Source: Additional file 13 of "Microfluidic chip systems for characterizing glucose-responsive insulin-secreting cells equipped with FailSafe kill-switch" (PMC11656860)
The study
The authors partially reprogrammed mouse pancreatic beta cells into a cell line and linked a suicide gene (HSV thymidine kinase, TK) plus mCherry to the cell-cycle gene Cdk1. TK is designed to make the prodrug ganciclovir (GCV) toxic to dividing cells. They test this switch in microfluidic chips.

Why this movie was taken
It is the 1 µM GCV condition of a series (0, 1, 20, 50 µM). Cells are embedded in alginate in the chip's central chamber; medium with GCV and DAPI flows in side channels and diffuses in. Confocal time-lapse, with the clock printed from 0.00 to 131.40 h; no scale bar. Top row: mCherry (red, used as the live-cell signal), DAPI (blue, used to stain dead cells, left out by live ones), and both combined. Bottom row: graphs drawn over time of red area, blue area (both µm²) and apparent cell viability (%).

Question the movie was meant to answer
How do the live-cell and dead-cell signals behave over time in cells exposed to 1 µM GCV in a 3D gel?

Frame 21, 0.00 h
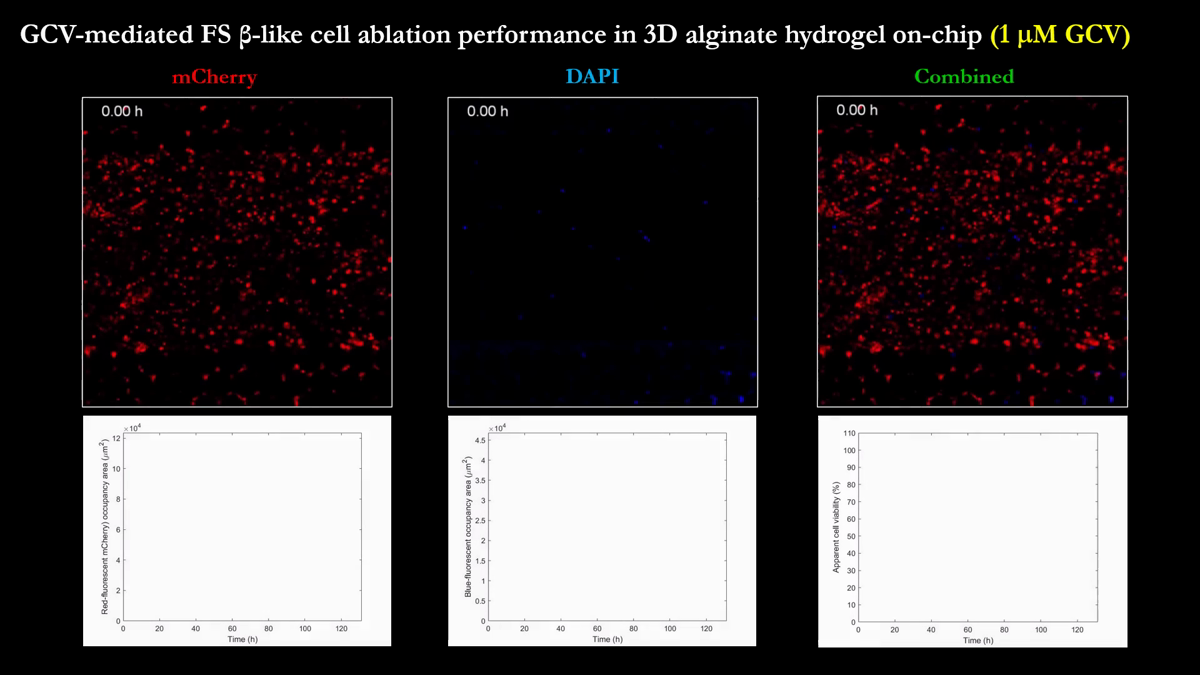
These beta-like cells carry their own kill-switch: because TK and mCherry are tied to Cdk1, a cell that turns on its division machinery should make both. TK adds the first phosphate to GCV, and cellular kinases add the rest. From other work, the triphosphate is built into DNA and stops chain elongation, so it is toxic mainly to proliferating cells (PMC8685296, PMC4419602); death would be expected to lag. A cell that stops cycling could escape, and might also lose mCherry without dying. DAPI reports a later step, binding DNA once the plasma membrane fails. The experiment asks whether 1 µM GCV, the lowest non-zero dose, lets death outpace proliferation.

At 0 h the population looks largely alive and Cdk1-expressing. Hundreds of mCherry-positive cells, single or in small groups, fill a broad central band of gel, and sparser cells sit in the lattice on either side, probably between pillars separating the gel from the side channels. Only scattered cells take up DAPI, with a few more in one lattice. These deaths probably come from handling and encapsulation, since GCV has had no time to act. A faint DAPI haze outlines that same lattice and the adjoining gel edge, so dye may still be diffusing in and dead cells deeper in the gel may be undercounted. The graphs are still empty.

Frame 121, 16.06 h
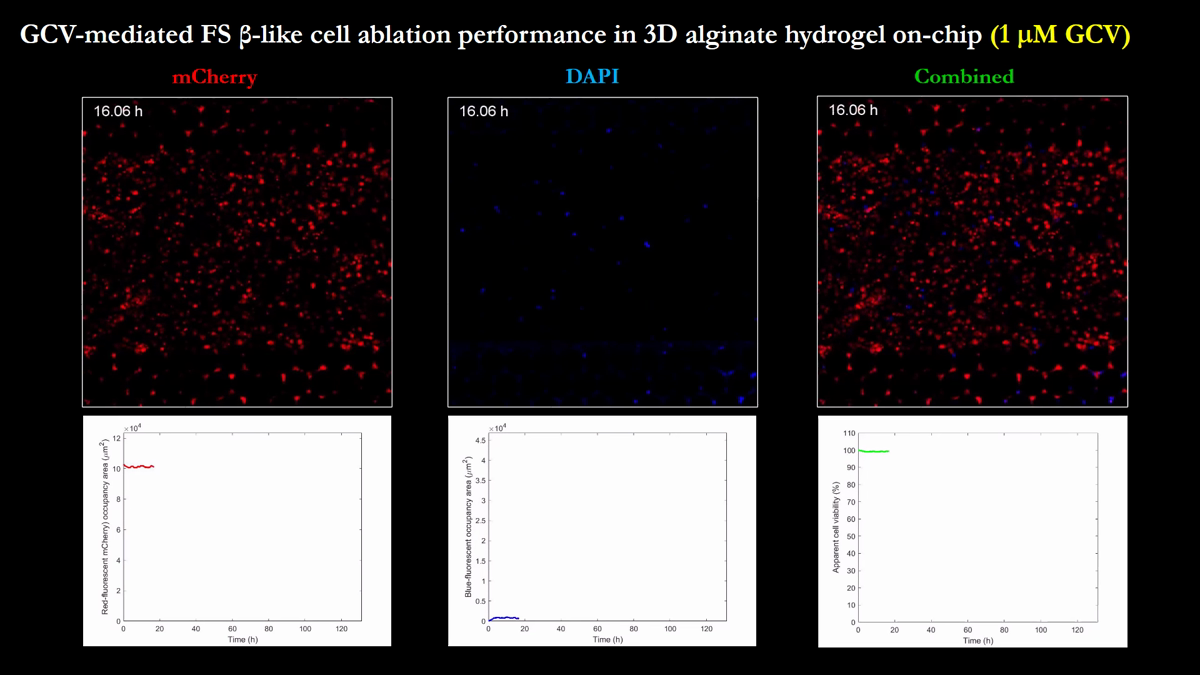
Over the first 16 h the population neither grows nor dies back appreciably. Plotted mCherry area holds near 10 × 10⁴ µm², and most cells stay where the alginate trapped them. This fits a lag: the cells may be adjusting to the gel, and those entering S phase with phosphorylated GCV would not yet have had time to die. A balance of division and loss could also give a flat line, and stable mCherry could hide an early fall in Cdk1 expression. The level total already hides a small difference: clearly bright mCherry signal drops by about a tenth in the central gel but rises among the lattice cells.

DAPI area climbs mostly in the first 5 h and then levels off near 0.1 × 10⁴ µm², leaving apparent viability around 99%, although a few more stained cells keep appearing in the central gel. This probably reflects dye reaching cells already damaged by encapsulation, plus a few early deaths, rather than GCV killing, which should accelerate later. The haze along the gel edge and lattice brightens somewhat without advancing as a front, so it is probably dye held at that boundary.

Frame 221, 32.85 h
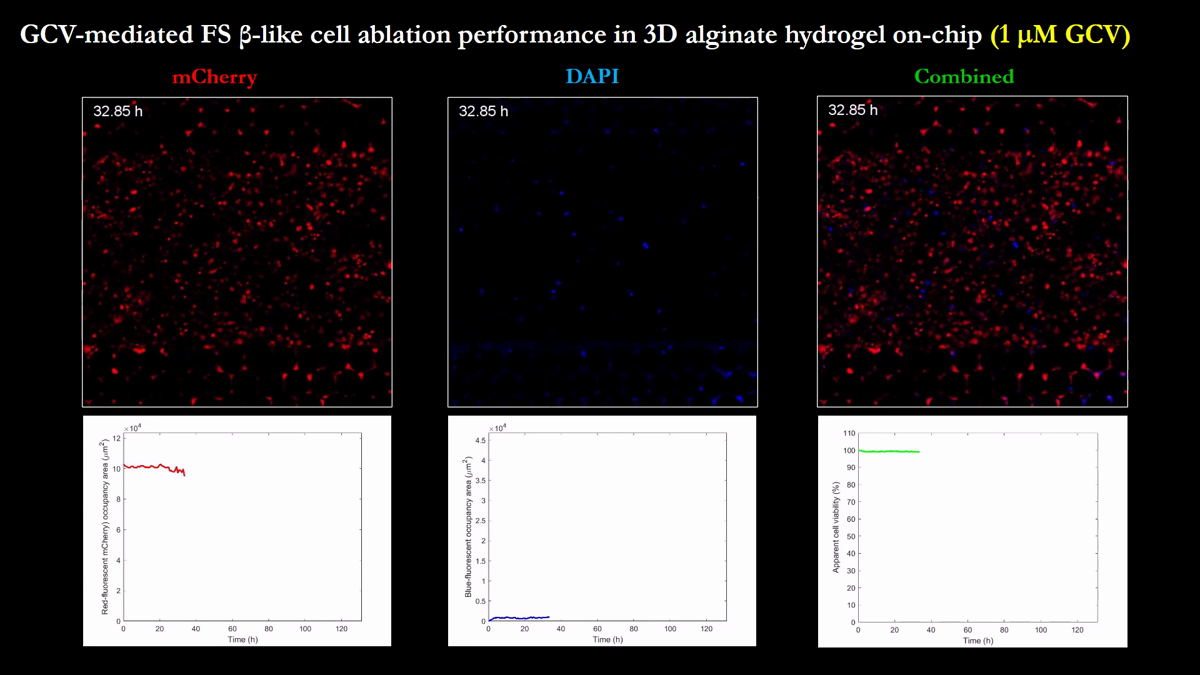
The kill-switch population begins to lose live-cell signal at about 24 h, without a matching rise in membrane failure. Plotted mCherry area holds near 10 × 10⁴ µm² until then and slips unevenly to about 9.8 × 10⁴ by 32.85 h, while DAPI area stays near 0.1 × 10⁴. Most cells remain in place, but bright mCherry signal in the central gel falls by nearly a fifth over the interval, more than the plotted total suggests, while cells in the flanking lattices stay bright. This is local fading rather than a wave of death.

The delay suits GCV, which needs cells to pass through S phase. Some cells may be shrinking or losing mCherry early in apoptosis, before their membranes admit DAPI. Equally, cells may be leaving the cycle in the gel and lowering Cdk1, which would also reduce TK and help them survive. Uniform bleaching or focus loss fits poorly, because lattice cells do not dim with the rest. In the no-GCV chip the brightest central cells also dim over these hours, but their total signal area falls only slightly, so part of the fading is probably not drug-specific. Apparent viability stays near 99%, because it weighs the two areas against each other and so barely registers mCherry loss without DAPI gain.

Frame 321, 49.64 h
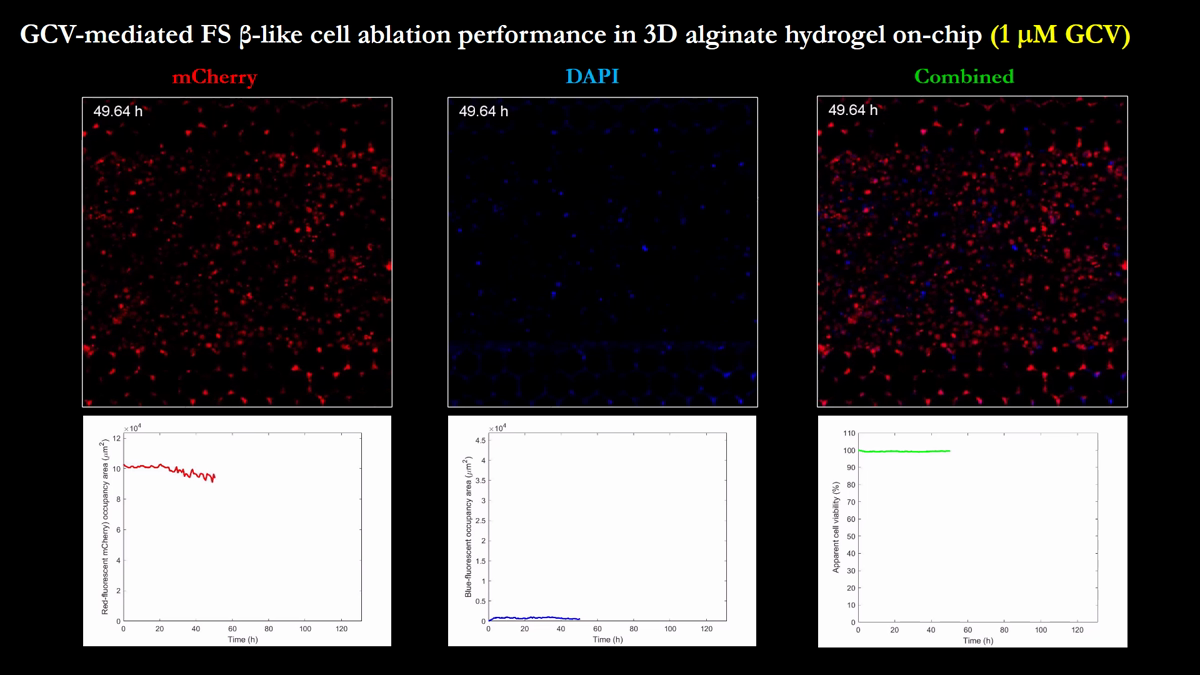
The population keeps losing live-cell signal slowly, still without a wave of membrane failure. Plotted mCherry area slips unevenly from about 9.8 to 9.5 × 10⁴ µm², with brief dips that recover. The loss lies in the crowded central gel, where bright mCherry signal falls by nearly another fifth, whereas cells in the flanking lattices become slightly brighter overall. Uniform bleaching or focus drift cannot easily produce that contrast. In the no-GCV chip, central mCherry area holds over the same hours, so GCV probably contributes to the fading, through early dying or through arrest that lowers Cdk1-linked expression.

Plotted DAPI area drifts down after about 40 h to about 0.05 × 10⁴ µm², but the stained nuclei do not show cells ceasing to die. Established ones keep their positions and nearly all their brightness, while faint new ones appear in the central gel and lattices. A low trickle of membrane failure therefore continues, too weak to lift the thresholded area. Apparent viability near 99% shows little detected membrane rupture, not unimpaired proliferation.

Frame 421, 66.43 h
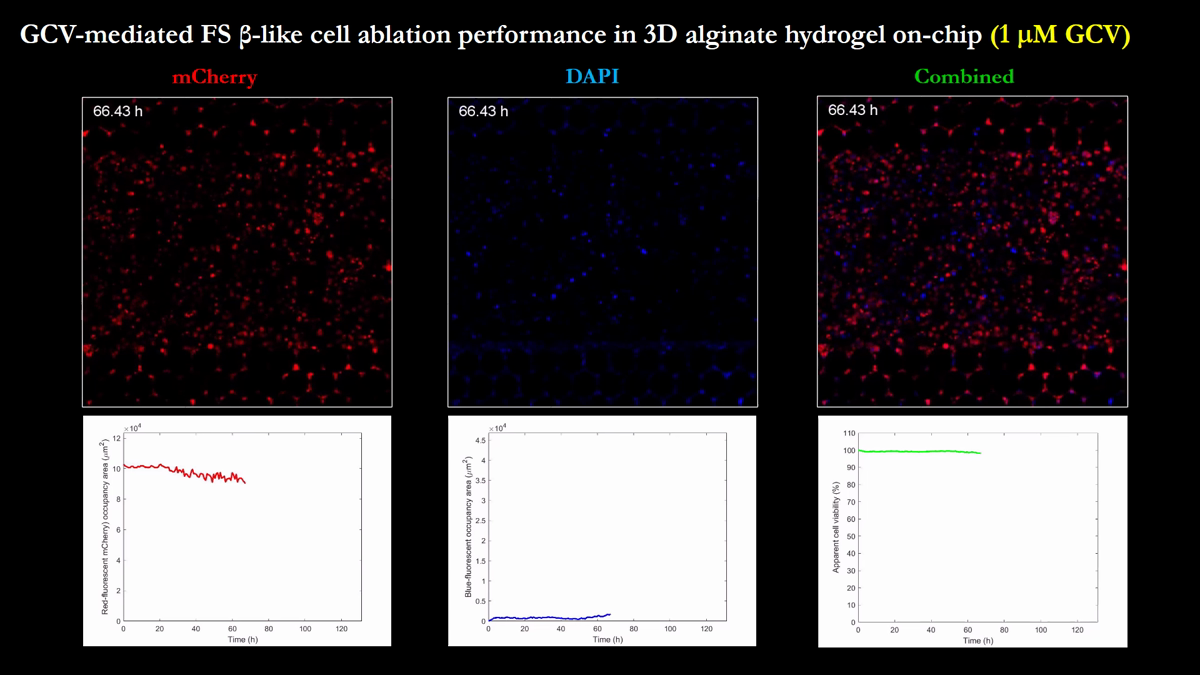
Membrane failure now becomes a sustained trend in the population, the first clear rise in detected death since the opening hours. DAPI area turns upward between about 50 and 55 h and reaches 0.15-0.2 × 10⁴ µm², as the number of stained nuclei in the central gel nearly doubles. mCherry area stays uneven near 9.5 × 10⁴ µm², ending near 9.1, a dip barely larger than its usual jitter. Apparent viability slips to between 98 and 99%.

The scattered, gradual onset fits GCV killing unsynchronised cells as each one passes through S phase, probably over more than one cycle at this low dose. Crowding alone is an unlikely cause: the no-GCV chip is far more densely filled, yet its DAPI area stays flat through these hours. At 20 and 50 µM, viability has already dropped well below this by about 64 h, so earlier killing at higher dose also points to the drug, with only one chip shown per dose. The DAPI gain is still far smaller than the mCherry area lost since 24 h, even allowing for nuclei being smaller than cells, so reduced Cdk1-linked expression or dying cells that are not yet leaky probably contribute.

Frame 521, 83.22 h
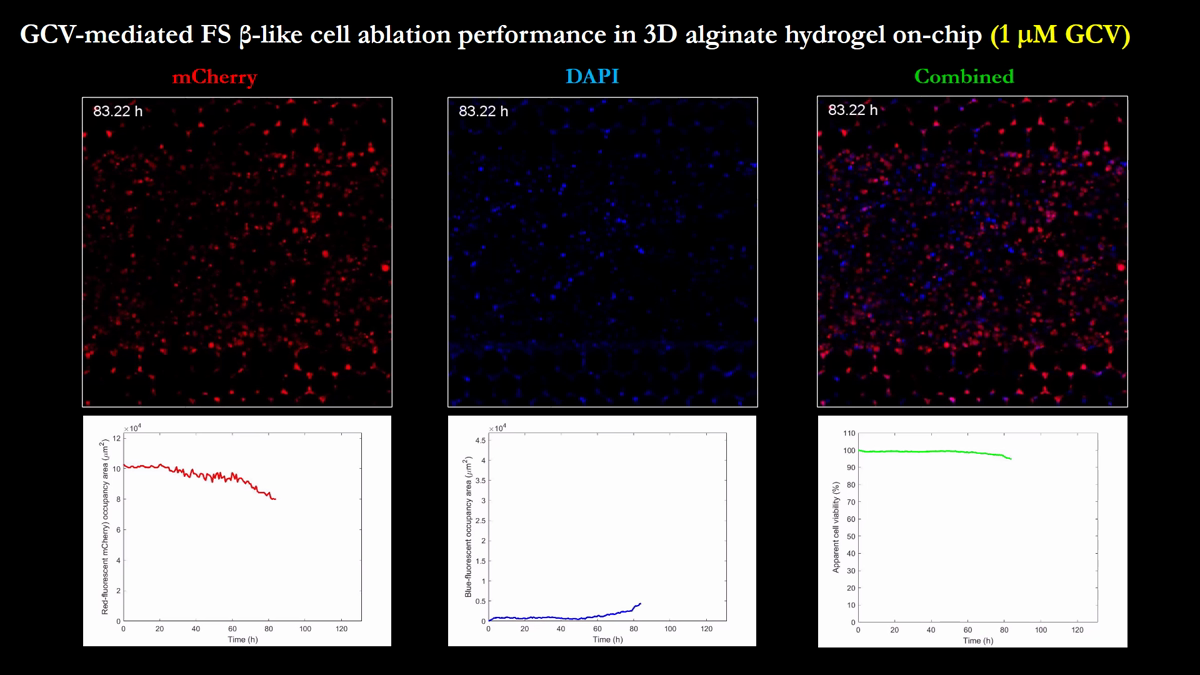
The population moves from slow fading into clear, accelerating cell loss, with the live- and dead-cell signals now diverging steadily. mCherry area falls from about 9.1 to 8.0 × 10⁴ µm², well beyond its earlier jitter, while DAPI area more than doubles to about 0.4 × 10⁴, steepening after about 78 h. Apparent viability drops to about 95%.

This fits GCV damage accumulating over successive S phases until more cells die and their membranes fail. DAPI gain now accounts for roughly a quarter of the mCherry area lost, far more than before 55 h. Because a stained nucleus covers less area than a whole cell, death probably explains much of the new decline, with falling Cdk1-linked expression or not-yet-leaky dying cells making up the rest.

New DAPI-positive nuclei are most numerous in the central gel, especially the half poorer in mCherry, but they also more than double among the sparse cells in the flanking lattices. mCherry there nevertheless holds, so bright and leaking cells now sit side by side. Death where cells are sparse and closer to the medium argues against crowding as the main cause, as does the denser no-GCV chip, where DAPI stays flat through these hours.

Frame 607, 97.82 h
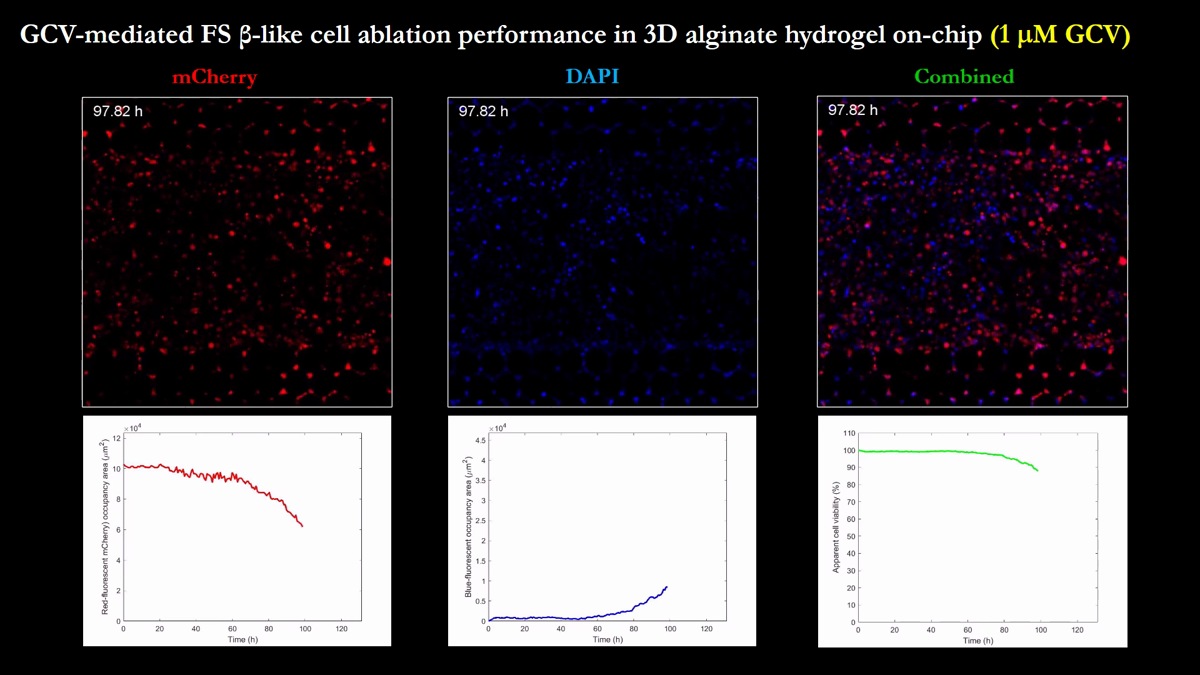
The population is now dying about twice as fast as in the previous interval, with no sign that division replaces the losses. mCherry area falls from about 8.0 to 6.3 × 10⁴ µm², mostly after 88 h, while DAPI area doubles in steps to about 0.85 × 10⁴. Both rates nearly double and the gain-to-loss ratio stays near a quarter, so fading and membrane failure may now be linked stages of death.

Acceleration fits GCV lesions accumulating as more cells pass through S phase. Worsening crowding or hypoxia is a weaker explanation: the more densely filled no-GCV chip gains only a trace of DAPI in these hours and stays about 99% viable. New DAPI-positive nuclei spread through the central gel, densest in the half where mCherry is sparsest, and they also increase in the flanking lattices. mCherry signal in those lattices still holds, so bright cells persist there; they should carry TK, and perhaps they have slowed their cycle while stable mCherry lingers.

Apparent viability of about 88% matches mCherry area divided by the two areas combined. With only a little over 60% of the starting mCherry area left, that figure probably understates cell loss.

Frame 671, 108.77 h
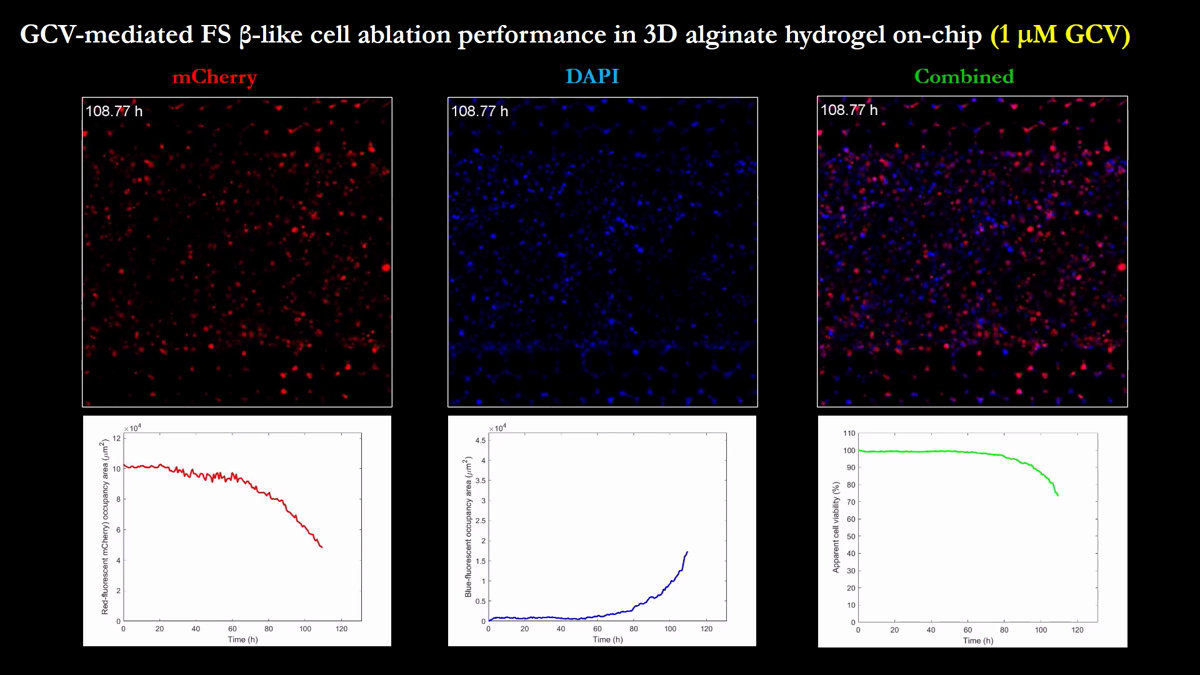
Membrane failure is now catching up with the earlier loss of live-cell signal. mCherry area falls from about 6.3 to 4.9 × 10⁴ µm², nearly the same hourly rate as before, although fewer cells remain to lose. DAPI area doubles to about 1.7 × 10⁴, rising more than twice as fast, with its steepest climb after about 105 h.

DAPI gain is now about 60% of mCherry loss, so the quarter ratio I read as a coupling was temporary. Probably many cells faded while dying and are only now becoming leaky, as in secondary necrosis without phagocytes. The plotted step near 106-107 h is probably a threshold effect, since the stained nuclei themselves increase smoothly through it.

DAPI-positive nuclei still crowd the mCherry-poor half of the central gel, but increase by a similar proportion in the other half, where many bright cells survive. The lattice cells, bright until now, lose about a third of their mCherry signal, so death or fading has reached the sparse cells as well. That spread fits accumulating GCV damage better than hypoxia confined to crowded gel; the denser no-GCV chip stays about 98% viable. Apparent viability drops to about 74%, while under half the original mCherry area remains.

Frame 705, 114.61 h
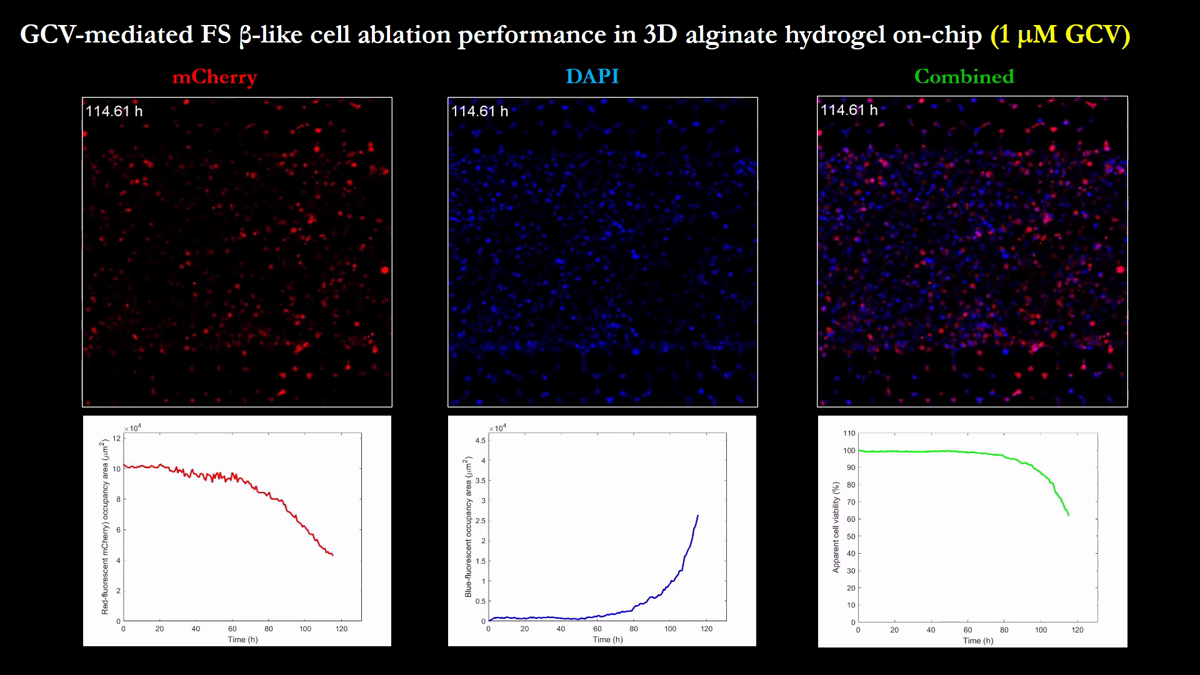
Membrane failure now outpaces loss of the live-cell signal, so the dying population is probably working through a backlog of cells that faded earlier. DAPI area climbs from about 1.7 to 2.6 × 10⁴ µm², twice the previous hourly rate, while mCherry area falls only from 4.9 to 4.4 × 10⁴, more slowly than before. DAPI gain is thus nearly twice mCherry loss, which newly fading cells alone cannot supply. This supports delayed secondary necrosis.

Many already faint nuclei brighten in place and new ones appear as well, so some of the gain may be progressive dye loading rather than new deaths. In the flanking lattices, DAPI area rises by half as mCherry falls by a fifth, and some cells there carry both signals, perhaps leaking but still holding mCherry, or admitting DAPI slowly while alive.

Bright cells persist where DAPI is sparsest: the mCherry-rich half of the gel keeps its signal area, while the other half loses nearly a quarter. Slowing overall loss may mean susceptible, cycling cells are running out. Apparent viability falls to about 62-64%.

